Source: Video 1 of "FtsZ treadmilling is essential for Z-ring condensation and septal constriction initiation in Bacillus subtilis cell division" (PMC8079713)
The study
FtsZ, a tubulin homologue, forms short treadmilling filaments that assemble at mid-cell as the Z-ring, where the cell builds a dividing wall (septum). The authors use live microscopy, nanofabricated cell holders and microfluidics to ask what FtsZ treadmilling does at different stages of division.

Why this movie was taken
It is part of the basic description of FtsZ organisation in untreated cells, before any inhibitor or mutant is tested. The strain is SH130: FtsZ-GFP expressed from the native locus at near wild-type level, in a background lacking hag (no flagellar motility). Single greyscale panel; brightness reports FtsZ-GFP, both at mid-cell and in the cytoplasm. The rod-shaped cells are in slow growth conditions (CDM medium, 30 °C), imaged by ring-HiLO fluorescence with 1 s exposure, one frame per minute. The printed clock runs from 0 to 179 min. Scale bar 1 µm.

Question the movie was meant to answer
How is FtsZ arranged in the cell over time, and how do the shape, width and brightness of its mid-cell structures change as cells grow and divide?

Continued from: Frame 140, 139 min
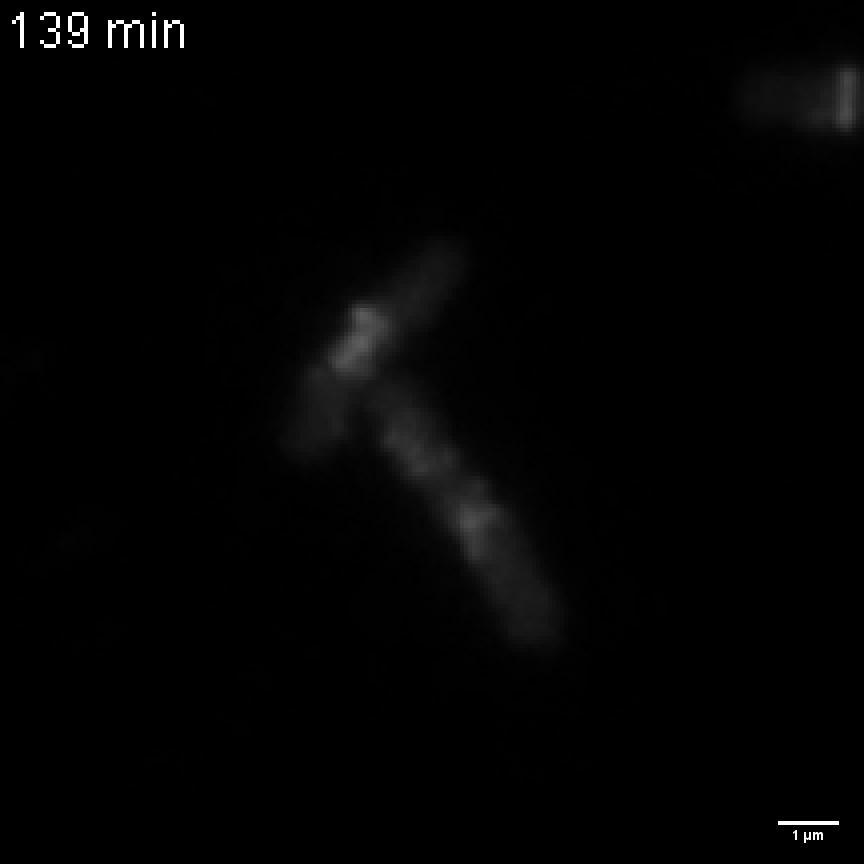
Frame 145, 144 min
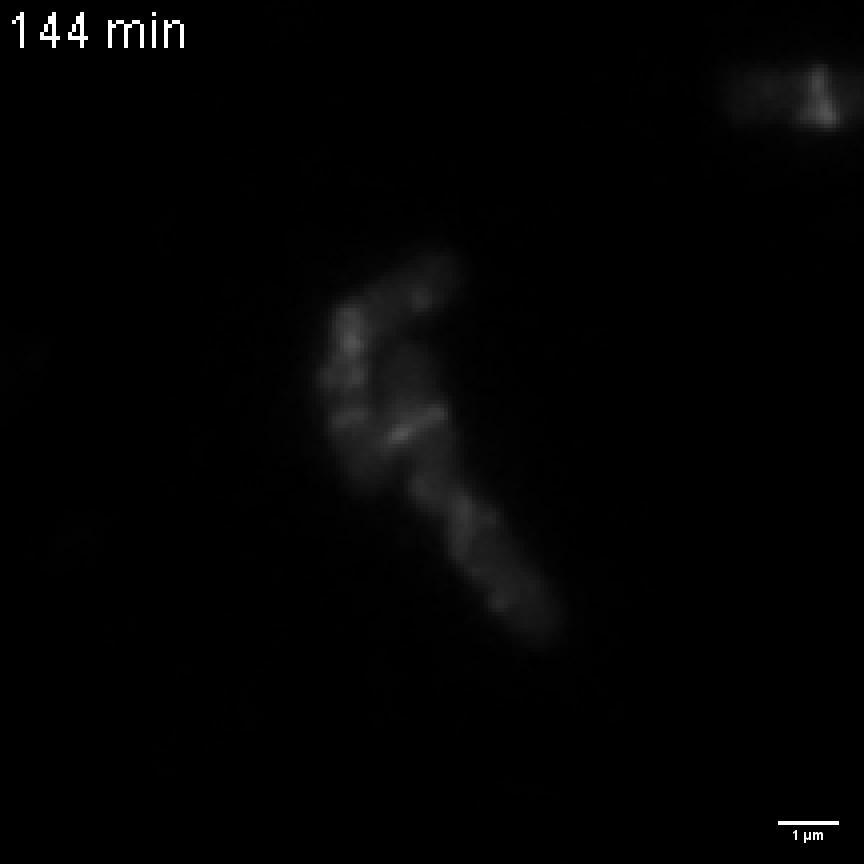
FtsZ now leaves both daughters' division sites and begins assembling in their halves. In the longer daughter, the mid-cell focus weakens while changing patches and foci appear on both sides; one half then gathers a broad, curved patch at 143 min and a thin, slightly oblique band across the full cell width at 144 min. This is probably an early Z-ring, though one frame cannot show that it will persist. In her sister, the cluster spreads from 141 min into irregular strands and foci through one half, with only a faint focus in the other. Short filaments are probably assembling and turning over before they align, with unequal timing between halves.

Both daughters also bend at their old division sites by 143 to 144 min, supporting completed septa that are starting to split and making a shared disturbance at 130 to 133 min less likely. The third cell's sharp band breaks into two clusters at 141 min, then re-forms by 144 min with one flank still splayed, the same unstable assembly seen earlier in the mother.

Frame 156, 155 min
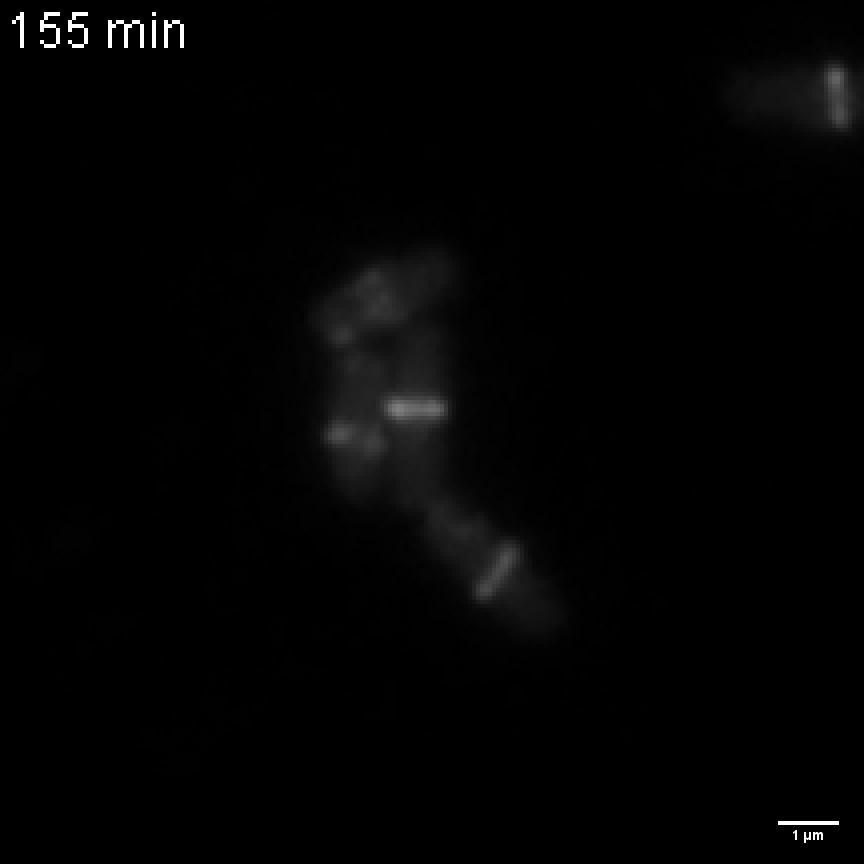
FtsZ now builds Z-rings in both halves of the longer daughter, while her sister's halves are still assembling theirs. In the inner half, the thin band of 144 min did not persist: its filaments splay by 146 min, form a broad patch at 148 min, then align at 150 min into a bar that is straight and full-width, about 1 µm, by 151 to 152 min and brighter by 155 min. The site held while the polymer was remodelled, as in the mother.

The other half takes a different route. Strands beside the old septum draw together into a compact patch close to the new pole at 147 to 149 min, which fades as a thin bar appears near the middle of that half at 152 to 153 min and strengthens. Subunits released there probably feed the ring, with Min activity possibly clearing the polar zone.

In the sister, one half shows a faint oblique band at 150 min that is clearest at 153 min and breaks into two foci by 155 min; the other holds scattered, shifting patches. The dark gap between these halves supports separation. No new ring visibly constricts.

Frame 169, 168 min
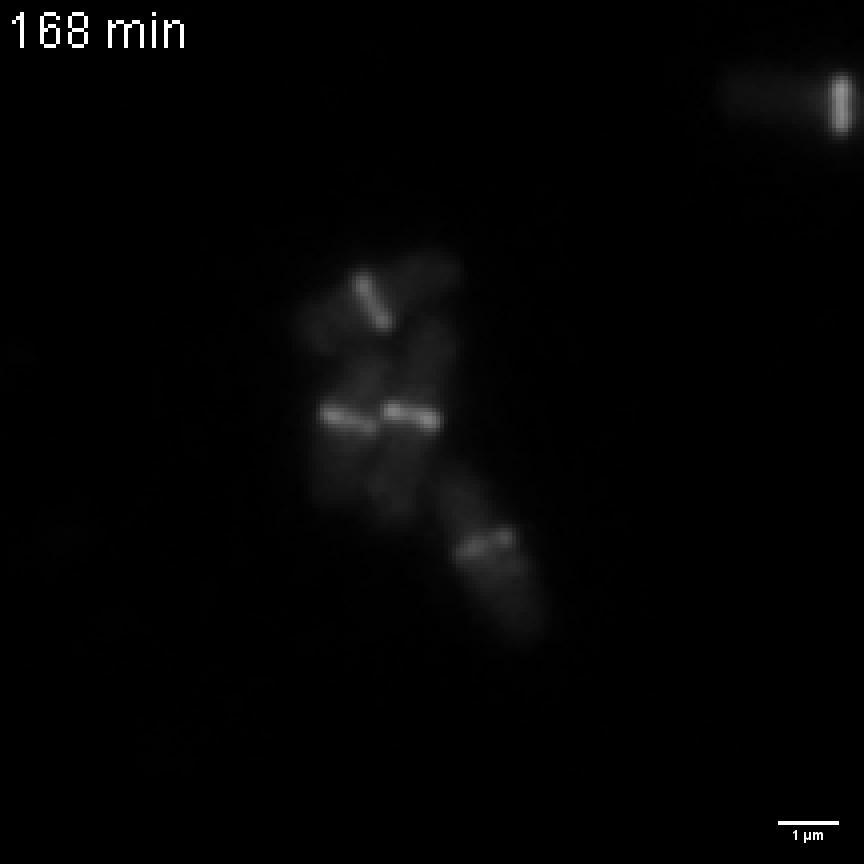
FtsZ now occupies a division site in all four granddaughters, but ring maturity differs even between sisters. The inner half of the longer daughter keeps its sharp ring at nearly full width, about 1 µm, so it has not clearly constricted. The outer half's thin bar proves unstable: its filaments open into a loop at 158 min, break into patches at 160 min, realign into a thin bar at 162 to 164 min, loosen into a patch at 166 min and re-form as an uneven band by 168 min. A narrow band in one frame is therefore weak evidence of maturity.

The other daughter's halves catch up. One gathers scattered polymer into a band by 157 min and a narrow bar by 162 min; the other passes through a loop and a bowed band before aligning at 166 to 168 min. As patches disappear, FtsZ is probably being gathered into these rings by turnover and bundling.

The longer daughter's halves swing apart suddenly, within the single minute between 163 and 164 min, and their new poles then lie side by side. Such a snap suggests that the last wall joining them gave way, and it strongly supports septum closure and wall splitting after the FtsZ collapse at 130 to 133 min.

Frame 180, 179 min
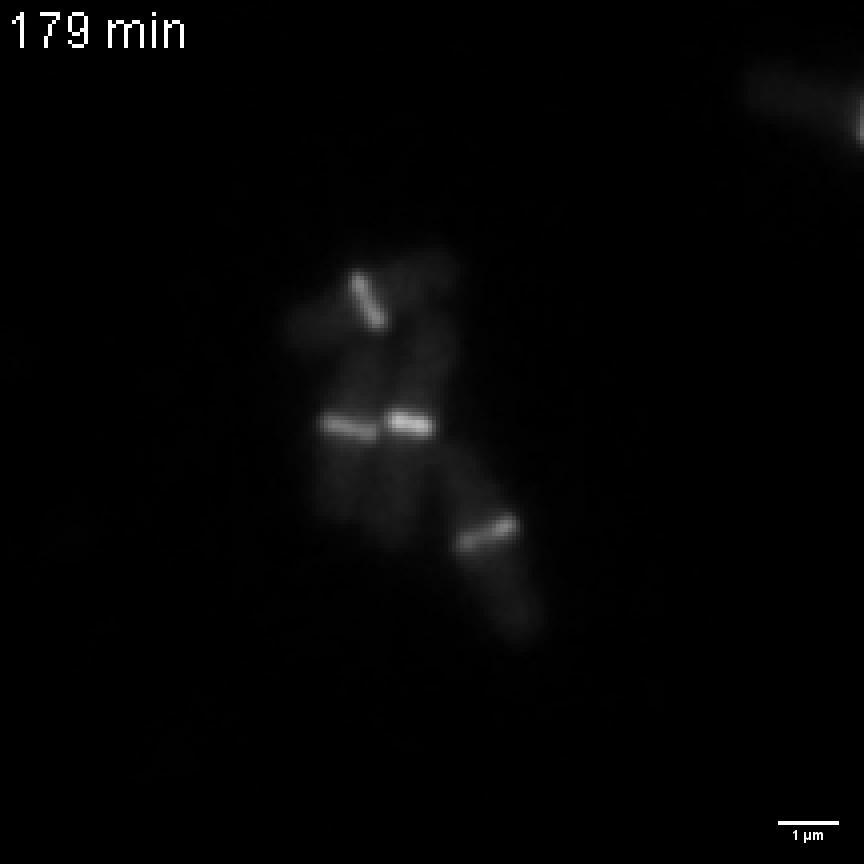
FtsZ begins a third round of constriction, but only in the granddaughter whose ring matured first, the inner half of the longer daughter. Her ring holds near full width, about 1 µm, until about 170 min, then shortens to roughly 0.75 µm by 179 min and brightens. Septal wall is probably growing inward and crowding FtsZ onto a smaller circumference; the total FtsZ in the ring also rises by about half over these minutes, so subunits are still being added. The lag from her sharp full-width ring at 151 to 152 min is nearly 20 min, longer than in her mother's generation.

Her sister's FtsZ is still condensing: the uneven band loosens into a broad patch at 170 min, realigns into a bar by 174–175 min, thickens at 177 min and narrows again by 179 min. Filament turnover and bundling probably continue together there.

The other two rings stay narrow and near full width, so sharpness alone does not mark the start of constriction. Recruitment or activation of septal synthases may set that delay, but FtsZ-GFP cannot show this. Divisions that were nearly synchronous among daughters are now staggered.

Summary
FtsZ filaments gather at mid-cell, turn over there, condense into a narrow Z-ring, then close inward as the cell divides. From other work, membrane anchors, crosslinkers and treadmilling organise the filaments, while Min and the nucleoid restrict where they persist. In the mother, FtsZ stayed a shifting, loosely bundled patch until about 36 min, became a sharp ring by 47 min, began constricting near 60 min and dimmed to a spot by 78 min. One daughter started a new assembly by 66 min, before that dimming. Her sister's ring was sharp by 95 min and hers by about 101 min; both constricted from 105–107 min and lost compact FtsZ at 131–133 min. Polymer then scattered through their halves, and four granddaughter sites formed by 168 min. Only one granddaughter was clearly constricting by 179 min, from about 170 min. Septal wall synthesis probably drove each closure, and later bending, sliding and a sudden swing of new poles strongly support completed divisions.

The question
The movie answers the question clearly for arrangement and shape, and partly for width and brightness. FtsZ goes from scattered or loose mid-cell polymer (32 and 144 min), through skewed bands, to a narrow ring (47–55 min), then a shortening, brighter ring (118 min) and dispersal (131–144 min). Axial width falls first, to about 0.3 µm, near the optical limit; ring diameter then falls from 0.9–1 µm to 0.45–0.5 µm in the daughters by 128 min. The total FtsZ in a ring rises as it condenses, stays roughly level or still rises early in constriction, and falls as it closes, so crowding accounts for part of the peak brightening. Diffuse signal falls by roughly a tenth as rings sharpen and recovers when they disperse, consistent with recycling. These values come from few related cells, and tilt, focus and resolution limit them. Treadmilling and wall synthesis are not resolved.

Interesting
First, condensed rings wait at nearly full width for very different times before constricting, about 13 min in the mother, 6 to 10 min in the daughters and nearly 20 min in one granddaughter, yet each then shortens at close to 0.02 µm per minute. Onset may depend on recruiting or activating septal synthases, and rate on how fast they work; in other work, synthase speed tracks constriction rate, and treadmilling is dispensable once constriction has begun (PMC10994842). I am moderately confident in the contrast, less in the cause; imaging FtsZ with labelled PBP2B and a septal wall label would test it.

Second, the mother's last ring overlapped a daughter's first assembly, whereas the daughters' FtsZ unravelled into strands before clear new rings appeared. In other work, Noc limits such migration of filaments from a closing ring over the nucleoid, and ZapA keeps them condensed (PMC7858058), so nucleoid position, ZapA or available FtsZ may set the pattern. The difference is visible, but a shared disturbance may contribute; tracking nucleoids and varying FtsZ levels in many lineages would help.

Third, sister granddaughters diverged: one ring was sharp within about 8 min of its first band, while her sister's kept loosening for about 25 min. Unequal inheritance of FtsZ or crosslinkers, or different nucleoid positions, could explain this. Confidence is low from one pair; lineage imaging with labelled ZapA and nucleoids would test it.

